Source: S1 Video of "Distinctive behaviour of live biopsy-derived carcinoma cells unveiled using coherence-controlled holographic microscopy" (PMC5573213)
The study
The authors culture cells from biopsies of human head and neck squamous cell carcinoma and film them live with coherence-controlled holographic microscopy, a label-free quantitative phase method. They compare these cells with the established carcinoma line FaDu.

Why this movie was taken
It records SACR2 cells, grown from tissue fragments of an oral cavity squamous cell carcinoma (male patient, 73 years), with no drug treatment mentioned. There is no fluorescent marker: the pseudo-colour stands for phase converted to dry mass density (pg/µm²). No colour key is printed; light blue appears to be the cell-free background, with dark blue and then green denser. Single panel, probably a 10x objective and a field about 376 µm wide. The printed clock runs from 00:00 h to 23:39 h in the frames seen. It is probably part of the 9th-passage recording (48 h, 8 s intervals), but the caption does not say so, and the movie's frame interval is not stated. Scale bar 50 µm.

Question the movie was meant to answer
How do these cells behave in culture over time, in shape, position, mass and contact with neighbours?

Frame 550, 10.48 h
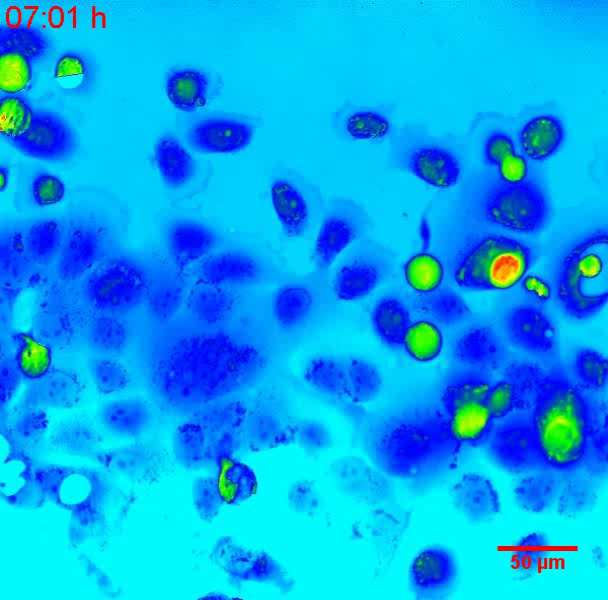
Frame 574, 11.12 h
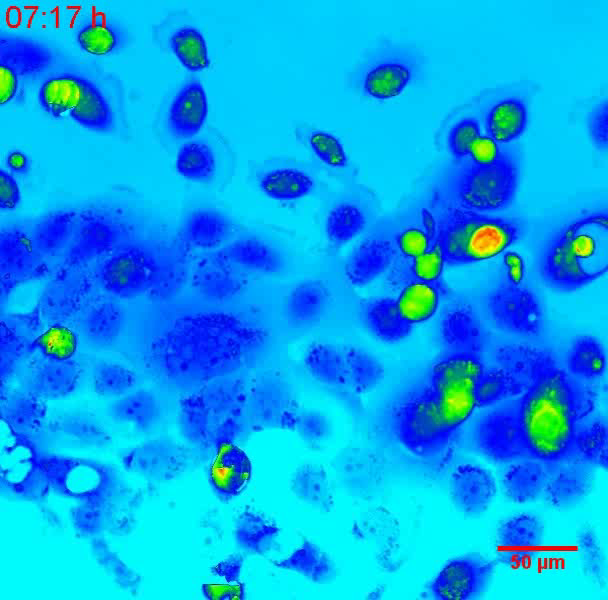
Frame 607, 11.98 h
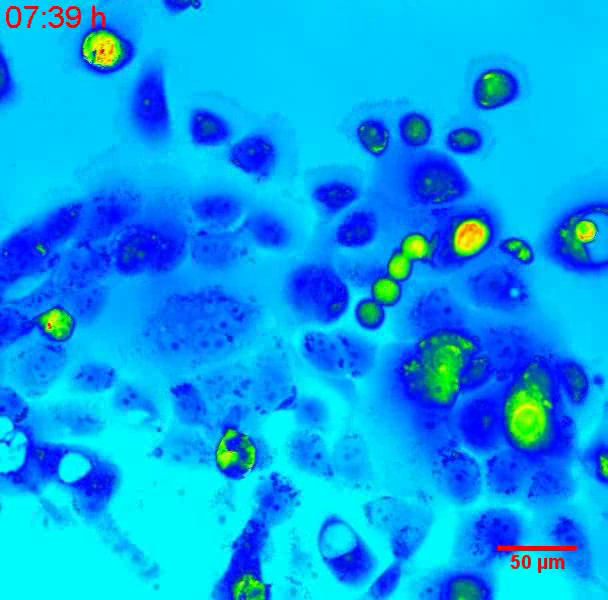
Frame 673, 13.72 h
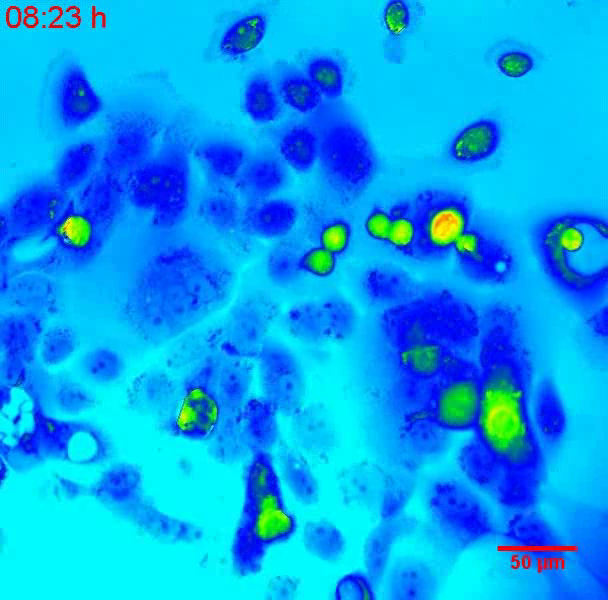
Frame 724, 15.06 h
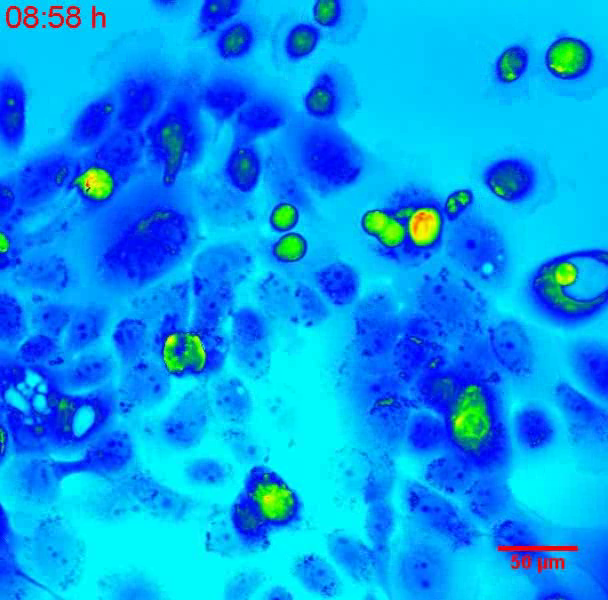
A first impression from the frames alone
A bird's-eye cell: a dense ball in a low-density cavity inside a crescent-shaped host, with the cavity looking larger by the end. Seen: a compact dense body stays in a pale space ringed by a crescent of denser cytoplasm for more than two hours and travels with its host. The pale space looks larger and the crescent thinner by 08:53-08:58. Established: this outline is typical of entosis, cell cannibalism or a large phagosome, and cell-in-cell figures are reported in head and neck carcinoma. Inference: this is a late cell-in-cell structure whose vacuole is swelling. A shed dead cell trapped in a gap between cells, or a vacuole with a body lying above it, could look the same. The uptake is not on film and the cell touches the field edge.

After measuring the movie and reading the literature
A dense ball carried inside a hollow cell
In one untreated oral cancer cell, a compact dense ball stays lodged at the wall of a large clear cavity for about 2.7 hours; it may be an engulfed cell or dead body, which was not tested, and the apparent growth of the cavity is mostly the cell sliding into view from the field edge.

Whether the ball is inside the cell could not be tested: there is no depth, membrane marker, filmed entry or fate, and my one overlap control failed. What follows rests on one cell.

Untreated cells from an oral carcinoma biopsy migrate as a loose sheet. At the right-hand field edge one cell looks like a bird's eye: a compact dense ball, a clear cavity, and a crescent of cytoplasm. The figure is real. It is there when the second window opens at 06:14 h and still there at 08:57 h. The ball was found in 123 of 123 sampled frames, wandered about 72 µm, and followed the cavity floor closely (displacement r = 0.92, partly built into the measure); sideways coupling to the outer edge was weaker (r = 0.44). Ball area is steady at one threshold but varies when a looser one merges it with the crescent.

The swelling vacuole does not hold. The cell starts cut by the field edge and slides inwards. Visible pale area grows about tenfold, but cavity height goes from 34-36 µm to 28-32 µm, then 26 µm, and the distance from ball to floor does not grow. While the cavity is whole, or nearly so, its area is flat at 499-532 µm². The crescent is not thinner at the end; its lower wall thins mid-window, then becomes thicker and denser. Against this, Fig 5B hints that the cavity may have been smaller before window 2, from two clipped views.

The ball sits against one wall. The reading across it is lower on the crescent side, the reverse of what a ball resting on the crescent should give, but this is uncalibrated. A lodged cell or swallowed corpse is favoured at about 55%. At least two other cells hold empty vacuoles, so a vacuolated cell with a body attached outside remains a serious rival, and a ball lying over the cavity cannot be excluded. Entosis as a mechanism is untested.

The authors do not discuss the cell, yet Fig 5B very probably prints it earlier beside the same red-cored neighbour. Entosis is mentioned only as earlier work with this microscope in what I read. Bird's-eye outlines in oral carcinoma are well described, as is the crescent-and-vacuole figure of entosis. FaDu showed none in low-zoom frames, a weak absence. What is left as new is one live record of a known kind of figure.

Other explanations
(a) Vacuolated host with a dead body stuck to or indenting it from outside, about 25%. For: empty round vacuoles without a ball in at least two other cells of the same window; free dense bodies are common. Against: tilted profile across the ball and 2.7 h of co-travel. Not excluded. (b) Ball lying over or under the vacuole, about 10%: the cavity adds almost no density, so phase cannot decide. (c) Gap between cells, or a ring-shaped cell open to medium above and below, about 7%. For: cavity density is close to medium. Against: a single moving rim closes it and no second cell is seen. (d) Host's own condensed nucleus or phase-unwrapping fault, about 3%: unwrapping faults here give straight cut edges; this ball is smooth in 123 of 123 sampled frames. Separate claim, apparent swelling: about 85% an effect of the field edge.

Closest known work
PMC9280122 (opened, passages) is nearest: review of cell-in-cell events in oral squamous carcinoma, showing bird's-eye and signet-ring outlines in spheroids. Same outline and tumour type; differs in being histology rather than label-free live film. PMC10907354 (opened, passages): entosis review with crescent nucleus, large vacuole, and a stage where the inner cell shrinks and the vacuole enlarges; no enlargement is measured here. PMC7563411 (opened, passages): entosis in adherent BxPC-3 and prognosis in head and neck cancer; same figure, other cells. PMC10572403 (not opened, abstract): cell-in-cell structures in HSC3 oral carcinoma spheroids. PMC7822940 (search words found nothing; abstract only): vacuole pH in cell-in-cell death. PMC4372376 (not opened, abstract): holographic microscopy of apoptosis and oncosis. The source's own reference 11 on entosis was not found. Left as new: only a 2.7 h label-free live record of one such figure.

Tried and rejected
Cavity swelling: put down to the field edge. Crescent thinner at the end: not found, though the lower wall was thinner mid-window. Circle fits to the cavity (about 20 to 13.5 µm radius): early arcs clipped, not relied on. Entry: the figure is already present when window 2 opens and a title card precedes it; no such cell in the right-hand crop of window 1. Fate: footage resumes by 20:53 h and the cell is not in the frames viewed. Overlap control on the small bilobed fragment: no detections in frames 637-669, so it failed. A first version of the tracking script crashed. The red-cored neighbour may be a second dense body in a host; it was not tested or counted.

